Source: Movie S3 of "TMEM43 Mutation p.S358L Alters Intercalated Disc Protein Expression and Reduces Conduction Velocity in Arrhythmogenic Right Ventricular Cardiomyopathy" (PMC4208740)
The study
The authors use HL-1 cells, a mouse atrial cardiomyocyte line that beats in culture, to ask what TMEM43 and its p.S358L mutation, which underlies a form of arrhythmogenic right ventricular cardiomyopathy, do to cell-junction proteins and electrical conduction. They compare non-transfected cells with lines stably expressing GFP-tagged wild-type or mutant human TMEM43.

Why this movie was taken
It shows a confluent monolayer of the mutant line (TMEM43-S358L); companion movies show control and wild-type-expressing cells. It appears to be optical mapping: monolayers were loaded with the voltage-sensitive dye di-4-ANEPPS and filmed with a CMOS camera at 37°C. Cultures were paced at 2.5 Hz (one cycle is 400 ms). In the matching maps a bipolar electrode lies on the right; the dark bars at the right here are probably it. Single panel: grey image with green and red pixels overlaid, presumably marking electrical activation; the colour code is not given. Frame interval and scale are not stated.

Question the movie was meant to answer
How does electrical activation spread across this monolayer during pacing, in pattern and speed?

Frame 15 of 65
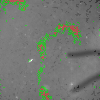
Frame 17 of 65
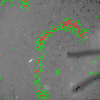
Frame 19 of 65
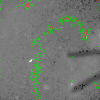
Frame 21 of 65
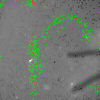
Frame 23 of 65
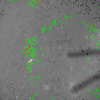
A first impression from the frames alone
The end of one earlier wave appears to outlive a full cycle, re-enter the view and meet the next paced crest. Seen: a compact marked cluster drifts steadily along the upper border toward the electrode side from about frame 14 to frame 43, at about the speed of an ordinary front. It leaves view near frame 45. Marks appear on the same border near frame 48, about where the drift would have carried it, then grow inward and join the paced crest at frames 53-54. The next beat's end reaches the same corner at frames 46-50, scatters and shows no such slide. Established: a broken wave end that finds recovered tissue can turn back, which is the first step toward re-entry. Inference: this was a single, non-sustained returning wave that the next paced front ended. The hidden stretch between frames 45 and 48 is unseen, so a separate source outside the view is possible.

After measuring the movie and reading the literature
A heart-cell wave may loop back once
In one sheet of mutant heart-muscle cells driven by an electrode, the end of one electrical wave creeps along the upper edge for about a whole beat, and soon afterwards, once in the movie, a wave enters from outside the view near where the creeping end was heading and merges with the next driven wave.

The tests that would settle this cannot be run: the wave is off view when it would turn, there is no stimulus trace, and there is one sheet per cell line. What follows is one event in one movie.

A paced heart-cell sheet should pass each stimulus as an unbroken ring that leaves the field. Here one wave's left end reaches the upper-left corner and creeps rightward along the upper border for 30 frames at 1.84 pixels per frame (r2 0.992), the crest's own speed (1.7-1.9). Its faint last third is denser than any of 34 displaced corridors (51 marks against at most 22). At frame 48 a front appears on the same border at x 78-88, grows inward, and fuses with the next paced crest at frames 52-54. Nothing like it occurs a cycle earlier, and the next wave's end does not slide. The first reader's observation holds.

The reading as that wave's own return is possible, not shown. For it: the projected ridge reaches x 79 at frame 48; the front spreads right first; and the paced arch had failed at row 14 in tissue later excited from above. Against it: the centroid, 82, lies just outside the 95% interval of 74-82; the ridge slows to 1.3 pixels per frame before vanishing, yet the gap needs 2.6; two frames are empty; and the slide had fused with the following crest at frames 28-32. The second wave's right arm could have curled back at an ordinary 1.4-2.3 pixels per frame, and a spontaneous source off view is open. I give the three 42, 30 and 20%.

A secondary inference is that this sheet answers alternate stimuli. Crests recur every 32-33 frames, against 16 in the wild-type movie. The 400 ms band in Fig. S4C is about as wide as 16 frames of travel, not 32. Marks at the electrode tip half-way between beats are clear in one of two mid-cycles; the other is at background. The paper states 1:1 capture. The wild-type sheet fires its upper-left region in two of four beats, so alternation is not peculiar to the mutant.

The Movie S3 legend already names wave breaks; Fig. S4C shows the start of the slide but not the return. Re-entry, wave break and collision are well known in HL-1 sheets. This is at most a new instance of a familiar kind; its cause, including any role of the mutation, is untested.

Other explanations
1) Right arm of the second wave curls back through the upper-right corner (~30%). FOR: from its positions at frames 35-40 it needs only 1.4-2.3 px/frame to reach x 82 at frame 48, an ordinary speed and easier than the 2.6 the slide needs. AGAINST: onset is at x 78-88 and spreads toward the right corner, whereas a corner source should enter from the right. It would still be a returning wave. 2) Separate spontaneous source outside the view (~20%). FOR: HL-1 cells beat spontaneously, the mutant irregularly (Fig. 6A); the start is unseen and alignment is only moderate. AGAINST: needs coincidence in place and time. 3) Optical or display artefact (~8%). AGAINST: smooth frame differences, stable grey level, corridor null; the upper-right is dim but registered a strong wave in frames 49-60.

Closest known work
Nearest opened: PMC6004038, re-entry in HL1-6 colonies; it also states that Umapathy et al. 2008 found stable re-entrant circuits in 32 of 45 HL-1 recordings, the rest wave break and collision, and that Hong et al. 2008 mapped HL-1 re-entry (neither original opened). Same: cell line family, wave break, collision, re-entry. Differs: stable circuits, not TMEM43. PMC7417656 (opened): spontaneous rotors and wavebreaks in HL-1 sheets, no mutant. PMC4208740 (source, opened): wave breaks in the legend, no return. PMC3877395 and PMC5681702 (openings only): wavebreak or re-entry from uneven recovery or fibroblast clumps. Left as new: one candidate single-cycle return in one paced TMEM43-S358L sheet, and probable alternate-stimulus conduction in it.

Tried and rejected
Random marks as the slide: rejected, 51 against maximum 22 of 34. Repeated or spliced frames: no sign in frame differences. Feature of every beat: rejected, absent one cycle earlier. 3D connected components: merge with the paced crests at every threshold tried, so cannot settle identity. Right-arm origin: tested by required speed, not rejected. 12.5 ms frames with 1:1 capture: disfavoured by the S4C band width. Electrode black pixels as stimulus markers: no pattern. First mid-cycle electrode-tip signal: not above background. Early patch in Fig. S4C: unexplained.

